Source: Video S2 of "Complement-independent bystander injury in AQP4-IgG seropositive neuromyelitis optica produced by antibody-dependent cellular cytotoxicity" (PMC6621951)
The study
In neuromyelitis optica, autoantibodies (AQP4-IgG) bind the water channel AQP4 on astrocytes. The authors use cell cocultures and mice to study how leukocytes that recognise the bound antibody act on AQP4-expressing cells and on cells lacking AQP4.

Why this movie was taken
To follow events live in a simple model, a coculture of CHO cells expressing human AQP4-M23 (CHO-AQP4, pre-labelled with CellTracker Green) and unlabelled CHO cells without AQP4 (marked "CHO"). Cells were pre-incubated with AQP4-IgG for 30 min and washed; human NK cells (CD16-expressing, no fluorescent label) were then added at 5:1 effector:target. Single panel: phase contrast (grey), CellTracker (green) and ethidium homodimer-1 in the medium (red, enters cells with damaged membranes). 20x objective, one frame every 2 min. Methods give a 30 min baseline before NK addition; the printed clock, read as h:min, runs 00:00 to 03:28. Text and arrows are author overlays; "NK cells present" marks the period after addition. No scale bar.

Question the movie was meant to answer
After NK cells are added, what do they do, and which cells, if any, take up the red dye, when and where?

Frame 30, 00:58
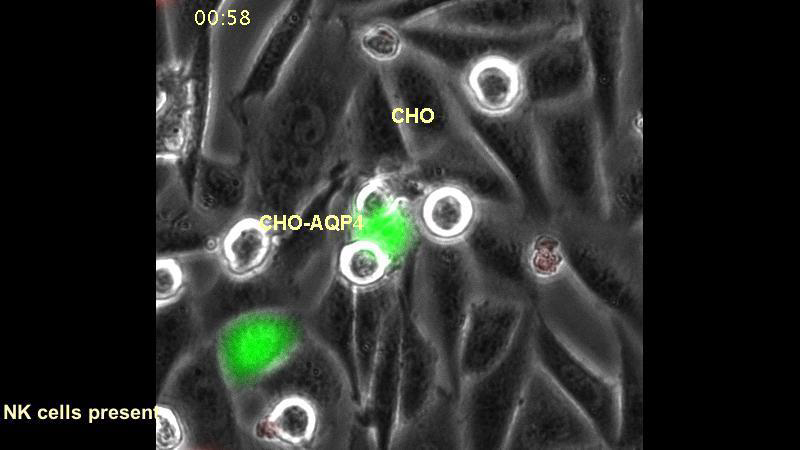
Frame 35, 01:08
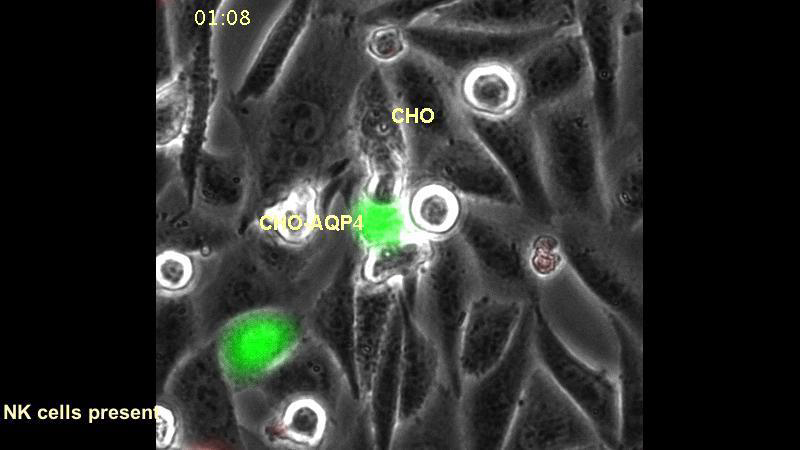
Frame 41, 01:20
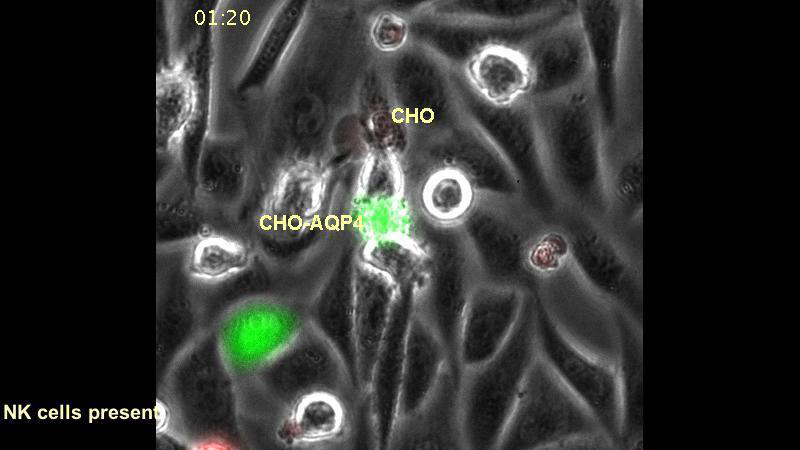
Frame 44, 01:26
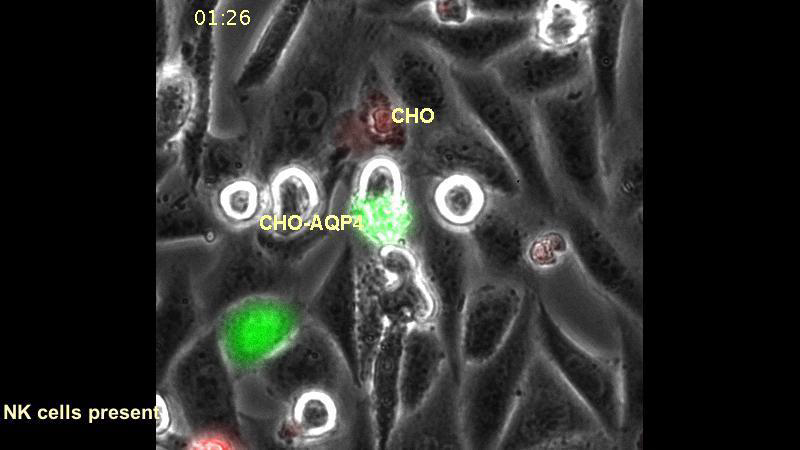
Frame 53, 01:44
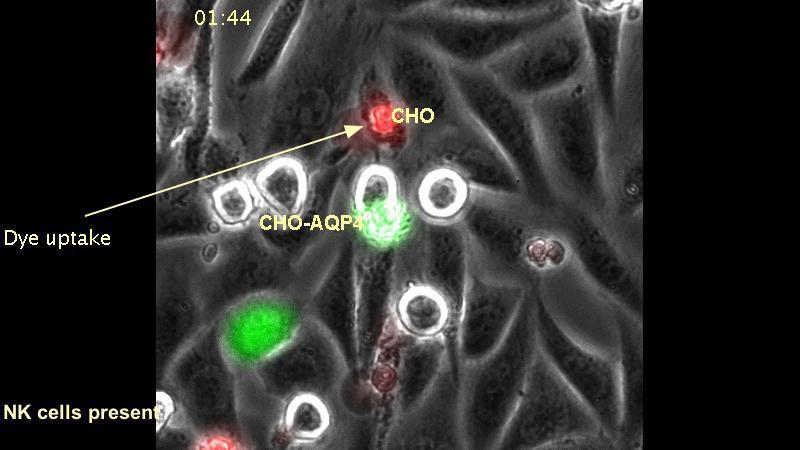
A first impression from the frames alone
Bystander death is limited to cells against the far face or body of spread, elongated NK cells. Seen: the first victim abuts the far end of an NK cell whose other end overlaps the coated target. The second victim lies beside the NK cell that had flattened against the target from below. CHO cells to the right of the target, beside an NK cell that stays round, do not leak. Known: NK cells normally gather granules and aim them at the synapse, which limits collateral damage. Inference: an NK cell activated by Fc on one face may release granules at its rear or along its underside, so bystander killing would be a short-range, misdirected secretion event rather than diffusion of perforin around the target.

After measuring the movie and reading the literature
Neighbours die where activated killer cells touch them
In one field, two uncoated cells beside an antibody-coated cell died after activated killer cells touched them, while at least one other touched cell survived; the source paper already reports killing by contact, and the movie cannot show where toxic granules were released.

The tests that would decide this, imaging granule release by cell face, and control time-lapse without antibody, cannot be run here. The other movie has complement and no NK cells. What follows is two events in one field.

When coated and uncoated cells lie together, NK cells that recognise the antibody can also kill uncoated neighbours. The first reader proposed that neighbours die only at the far face or underside of a spread NK cell, as if granules leaked from its back.

Seen. Two uncoated cells redden, at frames 40 and 50; the coated target follows at 85-86. Each changes in phase contrast earlier, at frames 33-34 and 44-45. The upper victim touches an NK cell that stays on the target until about frames 83-87. Cells right of the target are nearer to it, lie beside an NK cell that stays round, and do not leak.

Against the claim. The strict geometry, death while the NK cell still holds the target, fits 1 of 2 central victims. The lower NK cell lay mainly against the left of three elongated cells until about frame 41, and that cell survived; the middle cell was injured as the NK cell let go and crawled onto it. So at least 1 of 3 null cells touched by the spread NK cells lived: contact is not sufficient. 'Limited to' fails as well. Two of the four unlabelled objects that redden in view are at the left edges, and two more left-side cells bleb or round up without dye, none with a visible target in reach of the NK cell. Off-frame targets or antibody-independent killing are possible.

Untested. Nothing labels granules or perforin in the movie. For the upper victim, leakage at the free face and a second directed contact are about equally likely. One rear-leakage rule for both victims is unlikely.

The paper has this already. Fig. 3b shows the same NK cells and victims, the text reports contact in all of more than 20 bystander killings, and Fig. 7 draws local release onto an adjacent bystander, sequential attack, and diffusion. Its integrin-peptide experiment leads the authors to prefer sequential targeted attack. Its fall of death with distance fits contact or diffusion. The nearest other paper I opened, PMC11844255, shows dispersed granules causing bystander killing by another route.

What is left is a footnote: one victim of each geometry, both leaking before the target.

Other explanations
Rivals overlap, so the percentages are not a partition.
1) Rear or underside leakage from an NK cell still synapsed on the target (first reader). For: fits the upper victim. Against: left elongated cell at the lower NK's free side survived; middle cell was hit during detachment; RGDS effect suggests an adhesive contact. As rule for both victims about 10%; for the upper alone about 45%, versus 45% for a second directed contact.
2) Diffusion of perforin around the target. For: the paper's own population data do fall with distance, 0.22 to 0.06. Against: nearer cells spared here, contact tally. Contact also predicts a fall with distance, so that curve does not separate them. About 7%.
3) NK killing of CHO without antibody. For: left-side cells away from a visible target. Against: about 1% dead in pure CHO-null plus AQP4-IgG and NK. About 8% for the central victims; open for the left-side cells, where targets may be off frame.
4) Unlabelled AQP4 cells among bystanders. Against: 100% label retention stated. About 3%.
5) Spread of injury from the target. For: target shrinks and roughens from frames 33-41, around the upper victim's injury. Against: target dye comes about 35 frames (70 min) after the second victim. About 5%.

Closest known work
Nearest opened: PMC6621951 (source): same movie, same victims, contact-dependent killing, and release onto an adjacent bystander already drawn. Left as new: only that 1 victim fits each of two geometries and that both leak before the target.
PMC11844255 (opened, bystander passages): YTS NK cells lacking GCC2 disperse granules and kill bystanders once triggered; same principle, not CD16 and not by contact face.
PMC6122987 (opened, passages): CD16 shedding aids detachment and serial engagement; resembles the lower NK cell, but the next targets there are recognised ones.
Not opened: PMC5166499 (Hsu 2016, tried, not in the collection; title in a check, cited by source for CD16-alone bystander lysis), PMC1828617 and PMC9184626 (abstracts only).

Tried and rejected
No identical repeated frames (lowest mean difference 4.2). Long-gap and cumulative drift estimates were inconsistent, so unshifted fixed boxes were used. Automatic red onset at frame 18 in the upper-left box is a brief signal, zero again until about frame 50. The upper-right texture control is contaminated by a passing NK cell; the lower-right one drifts from 3.7 to about 7 without dye, a smaller change than in the victims but a reminder that texture alone is not proof. Right elongated box also rises to 22.6 around frame 46, then returns to about 15, as the NK cell passes. No scale bar, so no micrometres.

